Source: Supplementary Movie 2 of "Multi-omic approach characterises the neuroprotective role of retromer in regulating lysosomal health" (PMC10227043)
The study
Retromer is a protein complex that sorts membrane proteins in the endo-lysosomal network. The authors compare wild-type H4 cells with cells lacking its VPS35 subunit and with rescued cells, using proteomics, RNA sequencing and microscopy.

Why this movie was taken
It is the wild-type reference for live imaging of lysosomes and autolysosomes; matching movies show VPS35 knockout cells. The cell was co-transfected with LAMP1-GFP (labels the membrane of late endosomes, lysosomes and autolysosomes) and mCherry-LC3 (labels autophagic compartments). Only the GFP channel is shown here, in green, as one full-field panel; the merge and mCherry channel are separate movies. Spinning disk confocal, 37 °C. The paper mentions both amino acid starvation medium and full medium for live imaging; which was used here is not stated. The printed clock runs from 0:00:00 to 0:05:01, read as about 5 min; the frame interval is not stated for this file. Scale bar 5 µm.

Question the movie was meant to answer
How do LAMP1-labelled compartments behave, in shape and movement, over several minutes in a wild-type cell?

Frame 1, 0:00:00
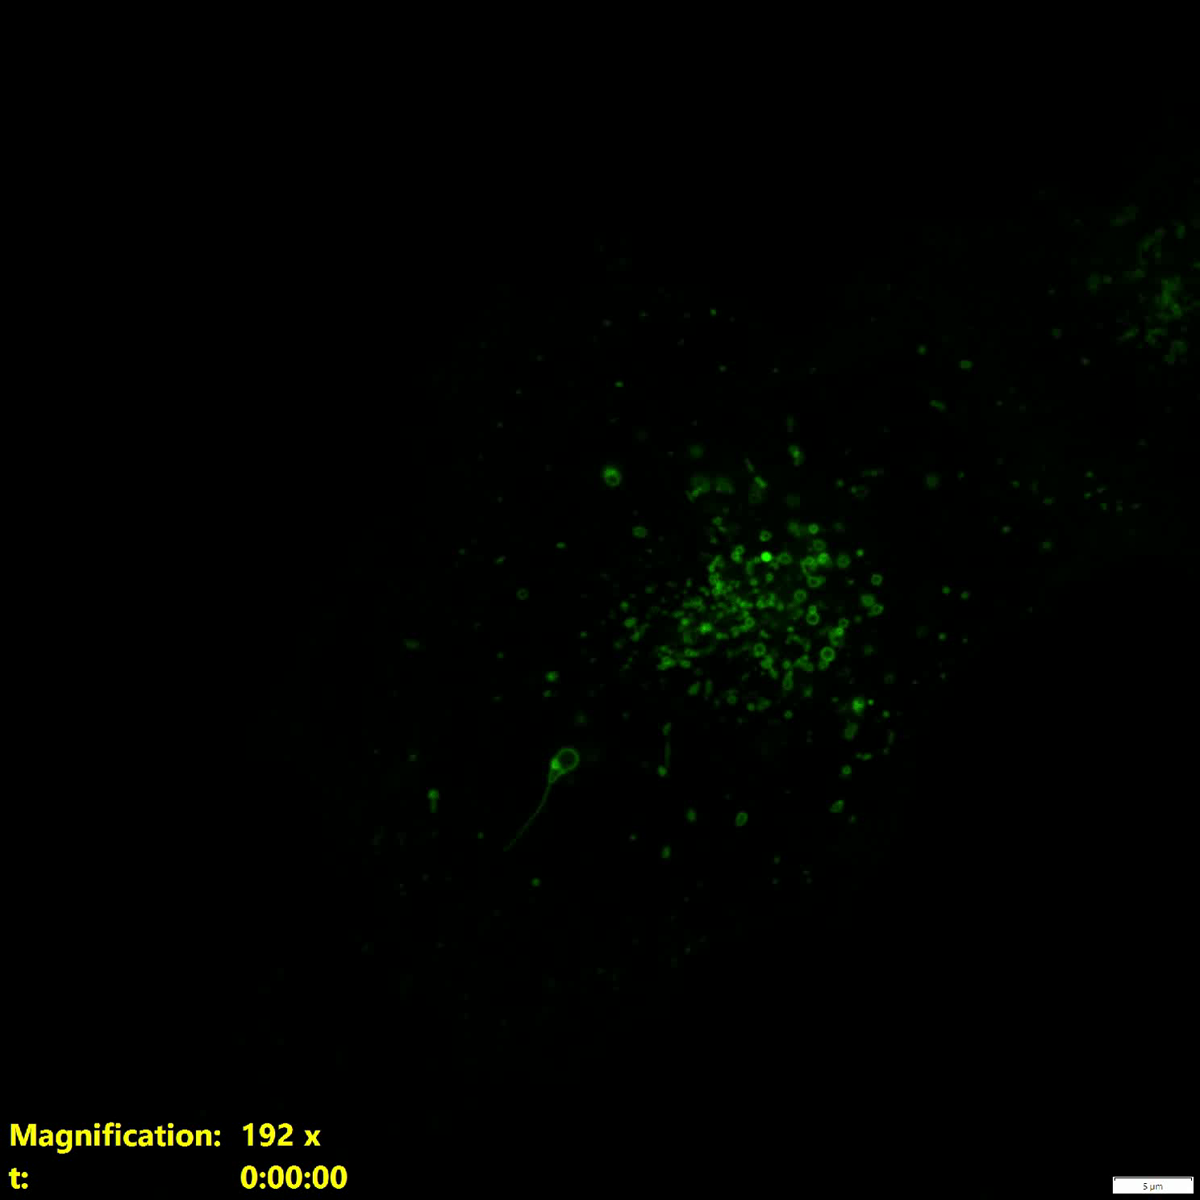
LAMP1-GFP marks the limiting membrane of late endosomes, lysosomes and autolysosomes, the cell's degradative compartments. These take in endocytosed cargo and fuse with autophagosomes, digest the contents, and recover membrane through tubules and vesicles. In other work, dynein carries them toward the cell centre, kinesins and Arl8 carry them outward, and lysosomes reform from tubules pulled out of autolysosomes. Retromer, through VPS35, sorts membrane proteins out of endosomes upstream, so this wild-type cell sets the normal shape and traffic against which the knockout is judged.

The wild-type cell holds most of its lysosomes in a dense central cluster, probably around the microtubule-organising centre, with smaller ones scattered toward the periphery; part of a second expressing cell lies beside it. Many compartments are rings under about 1 µm, as expected for a membrane protein around an unlabelled lumen, while others are dots or short rods too small or too closely packed to resolve. Outside the cluster, one larger vesicle, roughly 1.5 µm across, extends a thin tubule of about 5 µm from a bright base, pointing away from the cluster. In the companion mCherry-LC3 recording of this cell, LC3 fills the vesicle, so it is an autolysosome. Its tubule resembles a reformation tubule drawn along a microtubule, but one frame cannot show whether it is growing, retracting or about to split.

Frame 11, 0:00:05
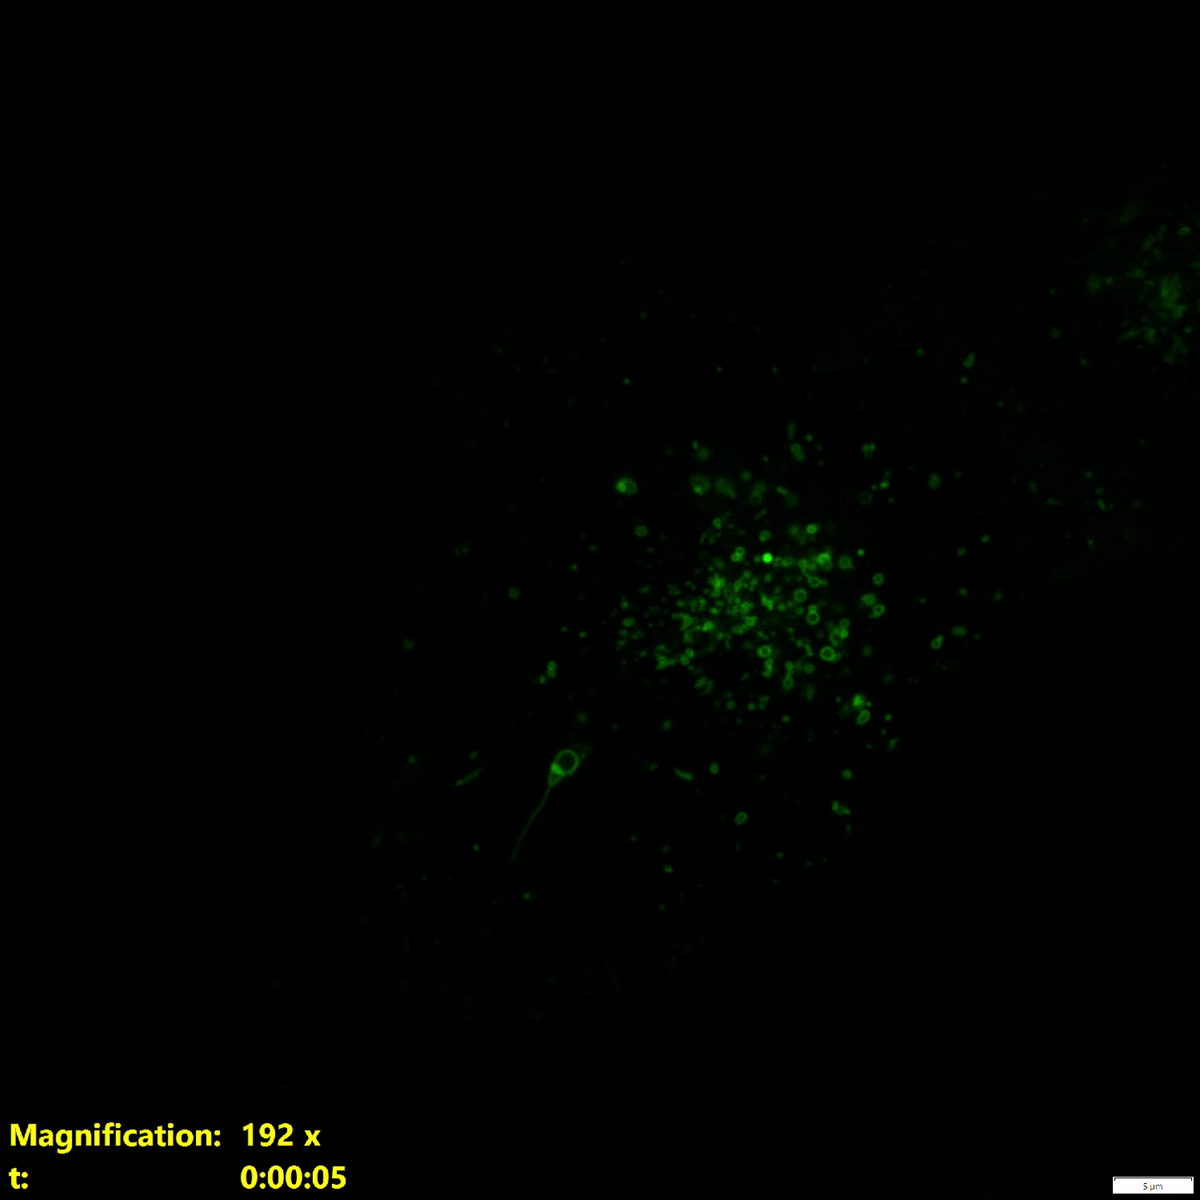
The wild-type cell runs two populations side by side: lysosomes that barely move in the cluster and motile ones around it. Within the cluster, the brightest compartment and several clear rings keep their places over 5 s, probably held by crowding, tethering or balanced motors. Outside it, a tailed compartment stretches into a rod of about 1.5 µm and travels 2 to 2.5 µm toward the cell centre, near 0.4 µm/s. That speed and directed path fit dynein on microtubules.

The large vesicle stays put and its tubule keeps its length of about 5 µm while the free end swings sideways by nearly 1 µm, so net growth or retraction is not evident. Below the cluster, a finer thread of nearly 3 µm links two bright spots for at least 2 s. Its upper end then lets go, and within about half a second the thread is gathered at the lower spot, from which a short rod moves off while the upper spot stays. This could be detachment and recoil of a tubule or fission near its upper end, since no break is resolved.

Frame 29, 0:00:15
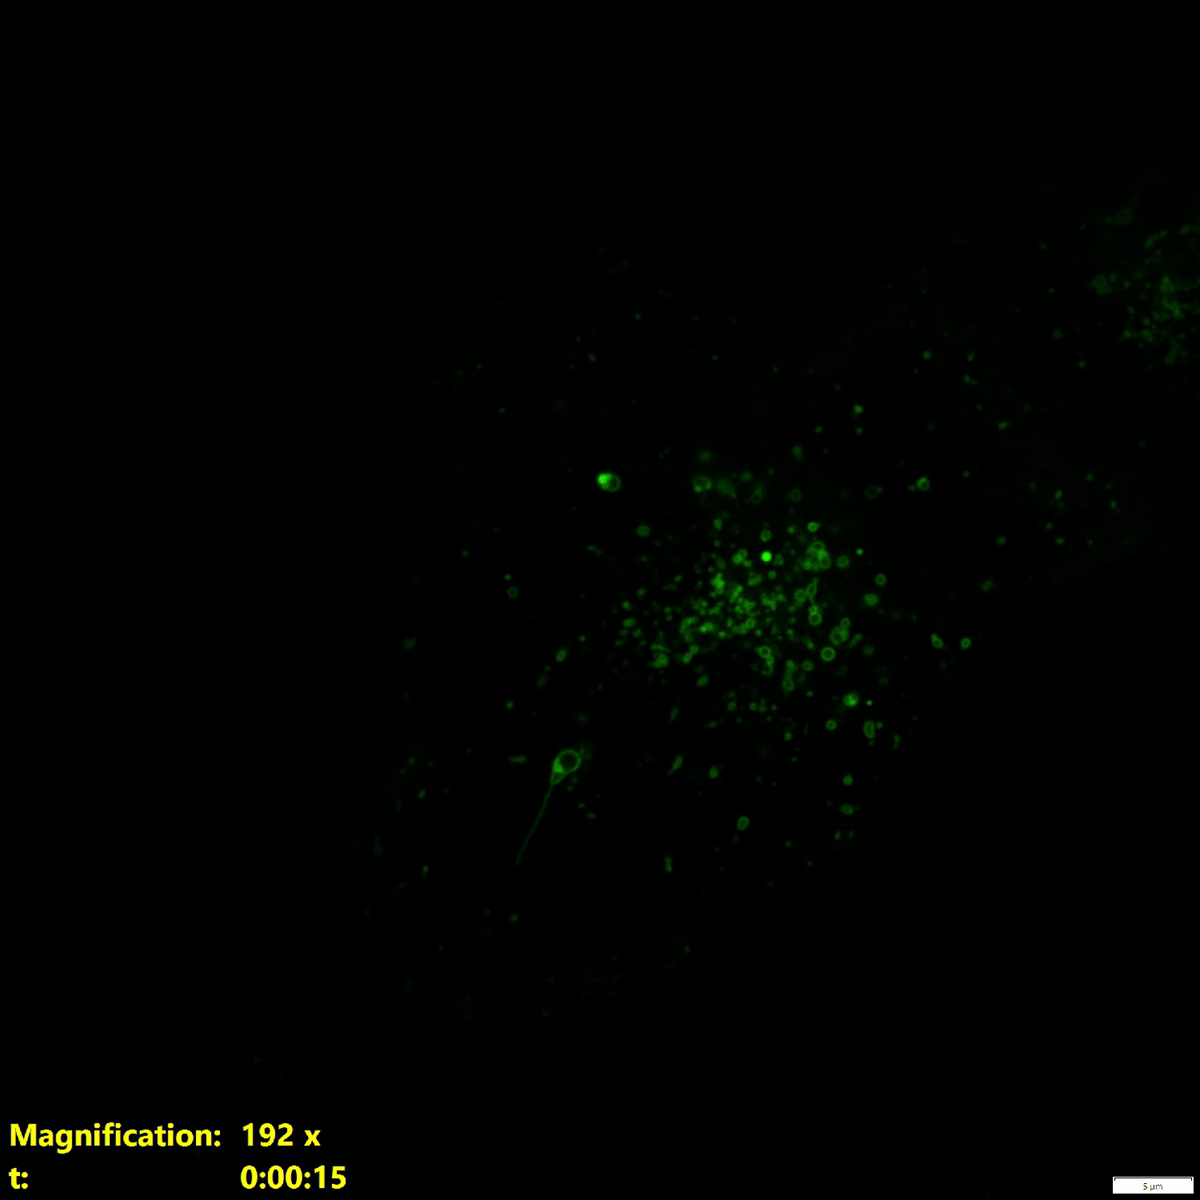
The wild-type cell keeps remodelling contacts between lysosomes while most of the cluster stays anchored. At the cluster's lower edge, two touching compartments stay together for much of the interval, one stretching into an oval. They then part to about 2 µm centre to centre, mostly in the last second or two, as if a motor pulled against a tether. This looks like contact followed by separation, though content could have passed between them unseen. Near the brightest compartment, several rings pack into a tight group, but no fusion is resolved.

Above the cluster, a vesicle with a bright LAMP1-rich cap drifts about 1 µm outward, cap leading, at roughly 0.1 µm/s. The cap could be a membrane domain or a second, docked lysosome. On the peripheral side of the tubulated vesicle, a rod probably moves about 3 µm inward in an uneven run.

The long tubule bends and straightens yet stays near 5–6 µm with no visible scission, so it is stable on this timescale.

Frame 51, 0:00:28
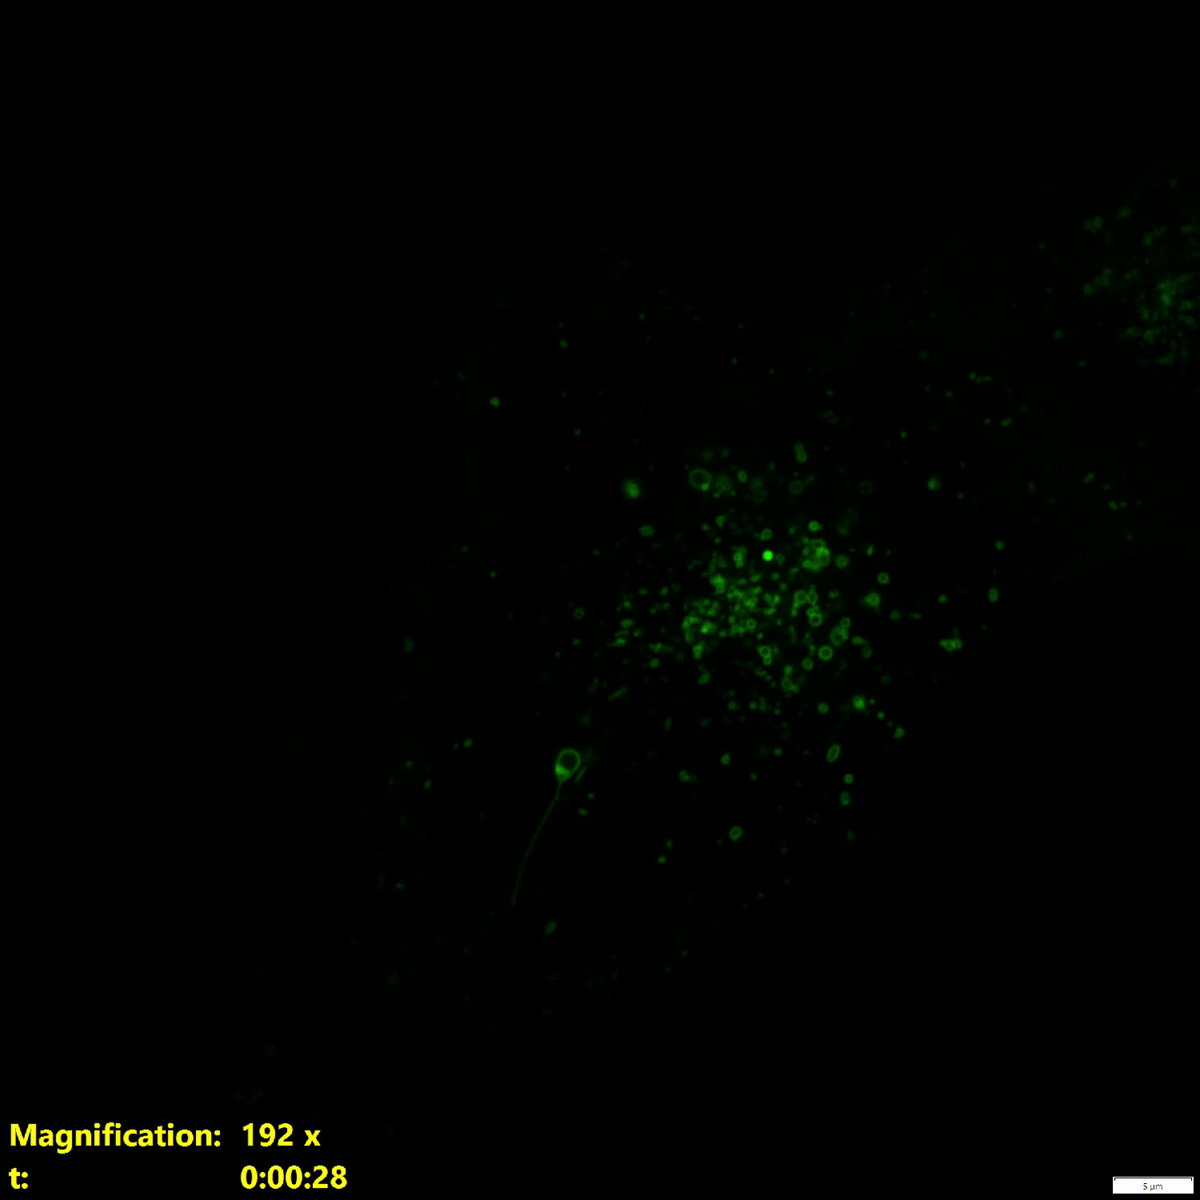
The wild-type cell is now lengthening the large vesicle's tubule after the pause. The tip advances fairly steadily away from the cluster from about 0:18, taking the tubule from about 5–6 to over 8 µm at 0.2–0.3 µm/s, while the vesicle stays put and its tapered base becomes rounder. Membrane is probably drawn from this autolysosome and pulled along a microtubule; in other work, the kinesin KIF5B, with clathrin and PI(4,5)P2, drives such autolysosomal tubules (PMC6697732). No scission is visible.

The LAMP1-capped vesicle reverses, drifting about 1.5 µm back toward the cluster with its quickest step near 0:25, as opposing motors or a change of track would allow. It dims abruptly at that step, most likely by leaving the focal plane rather than losing LAMP1.

At the cluster's outer edge, two compartments about 1.7 µm apart come together and now touch. That could be docking before content exchange, but their profiles have not visibly merged. Most of the central cluster stays anchored.

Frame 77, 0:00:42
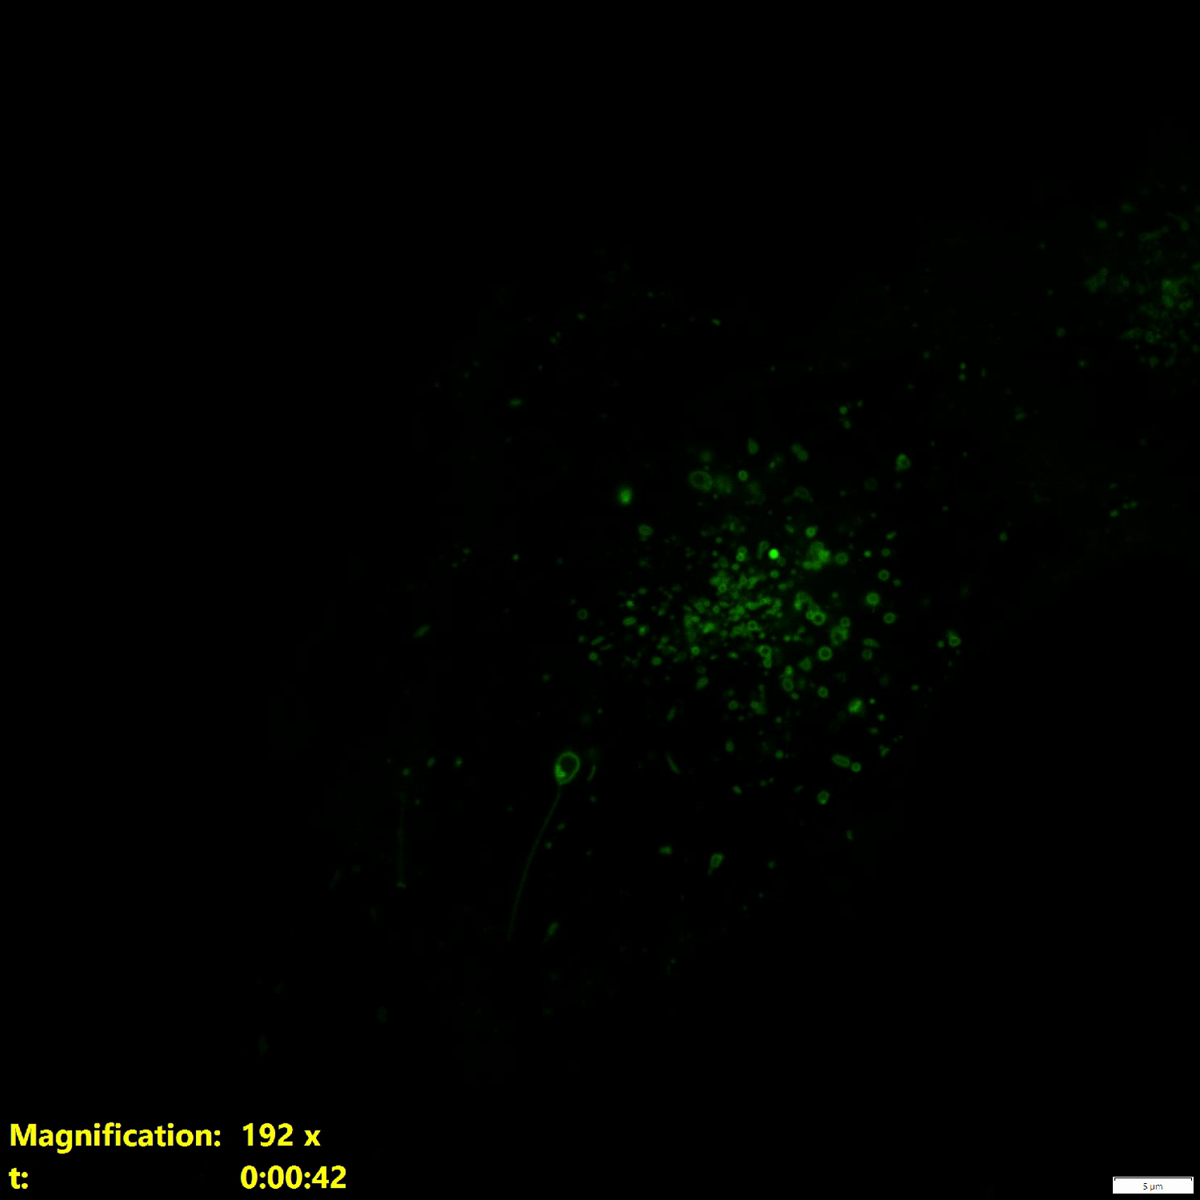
The wild-type cell is still lengthening the large vesicle's tubule, but extension has slowed: it goes from about 8 to nearly 10 µm, with much of that gain in the first 5 s and only slow advance afterward. The vesicle and attached base barely move, so membrane is probably still being drawn from it against rising tension or a less active motor. No scission is visible.

Farther toward the periphery, a second, fainter LAMP1 thread comes into view from about 0:37 and spans 5–6 µm by 0:42, with a spot at its outer end. A spot lay near that place already, so a tubule may have been drawn between compartments, or drifted into focus; its parent is unclear. If real, tubulation is not confined to one vesicle.

Below the cluster, a ring travels about 2 µm outward, mostly before 0:35, then nearly stops and now shows a short tail, perhaps membrane held by a tether or pulled by a motor. Most of the central cluster stays anchored.

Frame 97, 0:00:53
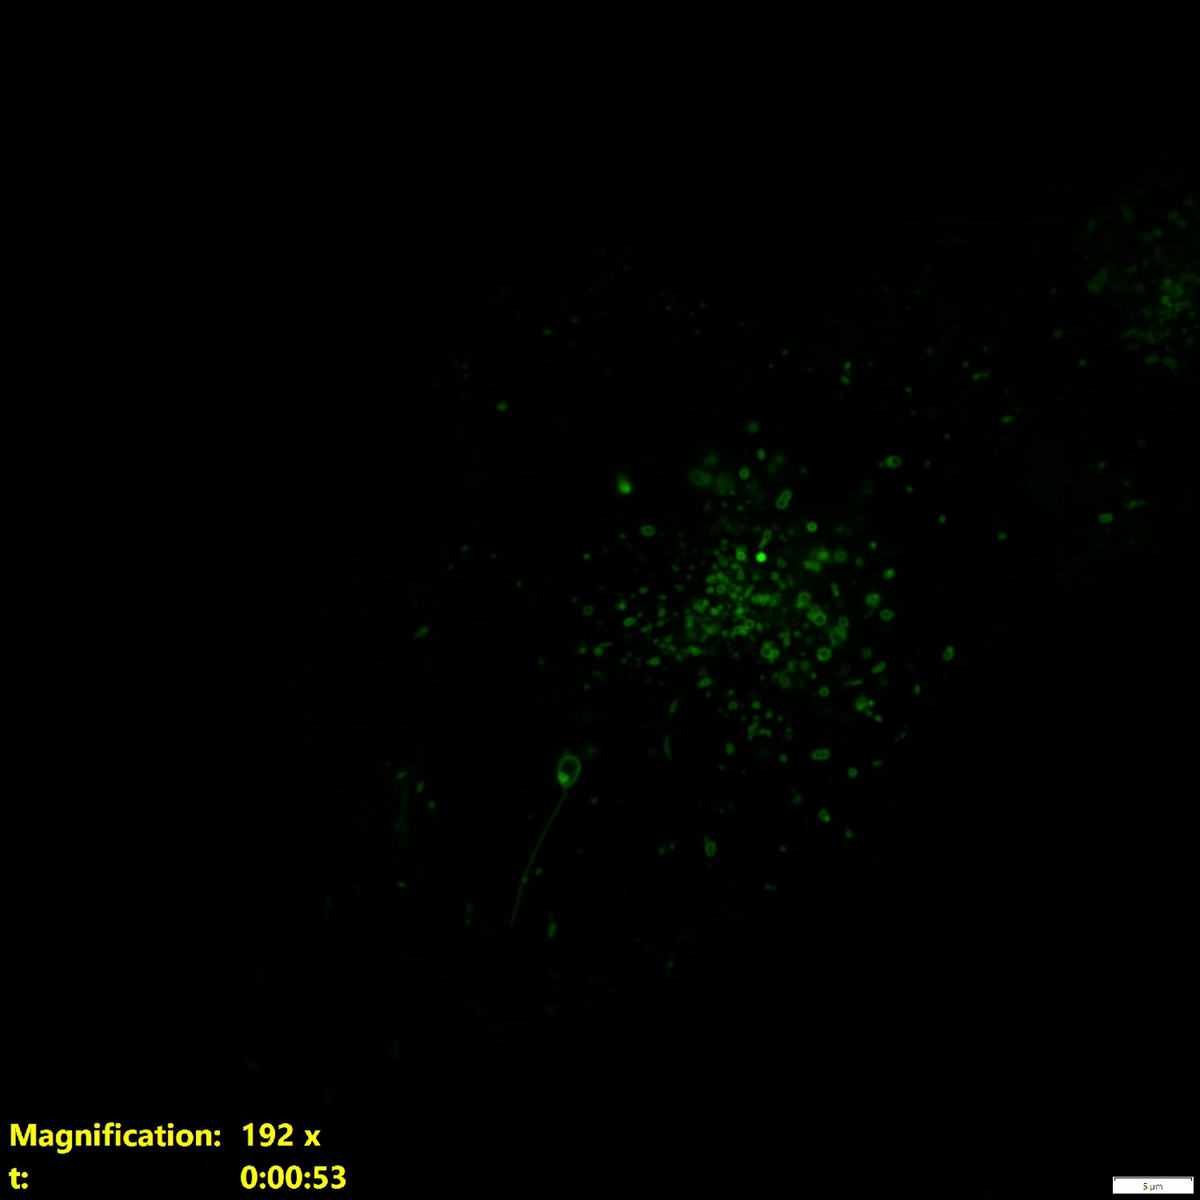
The wild-type cell has stopped extending the large vesicle's tubule. The tip holds until about 0:48, then slips back by about 1 µm within a second or so and holds again, leaving the tubule just over 9 µm long. So brief a slip fits a motor or anchor at the tip letting go and catching again against membrane tension; no scission is visible.

The fainter peripheral thread pulls its outer end about 2 µm toward the cluster from 0:49, leaving some 4 to 5 µm, while the spot at its outer end stays behind. This fits detachment and recoil, although loss of focus could mimic it. Below the cluster, the ring's short tail disappears as the ring backs up by nearly 1 µm, probably reabsorbing that membrane. Such short-lived extensions need not yield new lysosomes.

Above the cluster, an elongated compartment travels about 3 µm inward, fastest from 0:46 to 0:50 at about 0.5 µm/s, then slows at the crowded edge. This is consistent with a dynein-driven run. Even the brightest clustered compartment creeps about 0.8 µm, so anchoring there is loose. The capped vesicle brightens and dims again, supporting focus changes over LAMP1 loss.

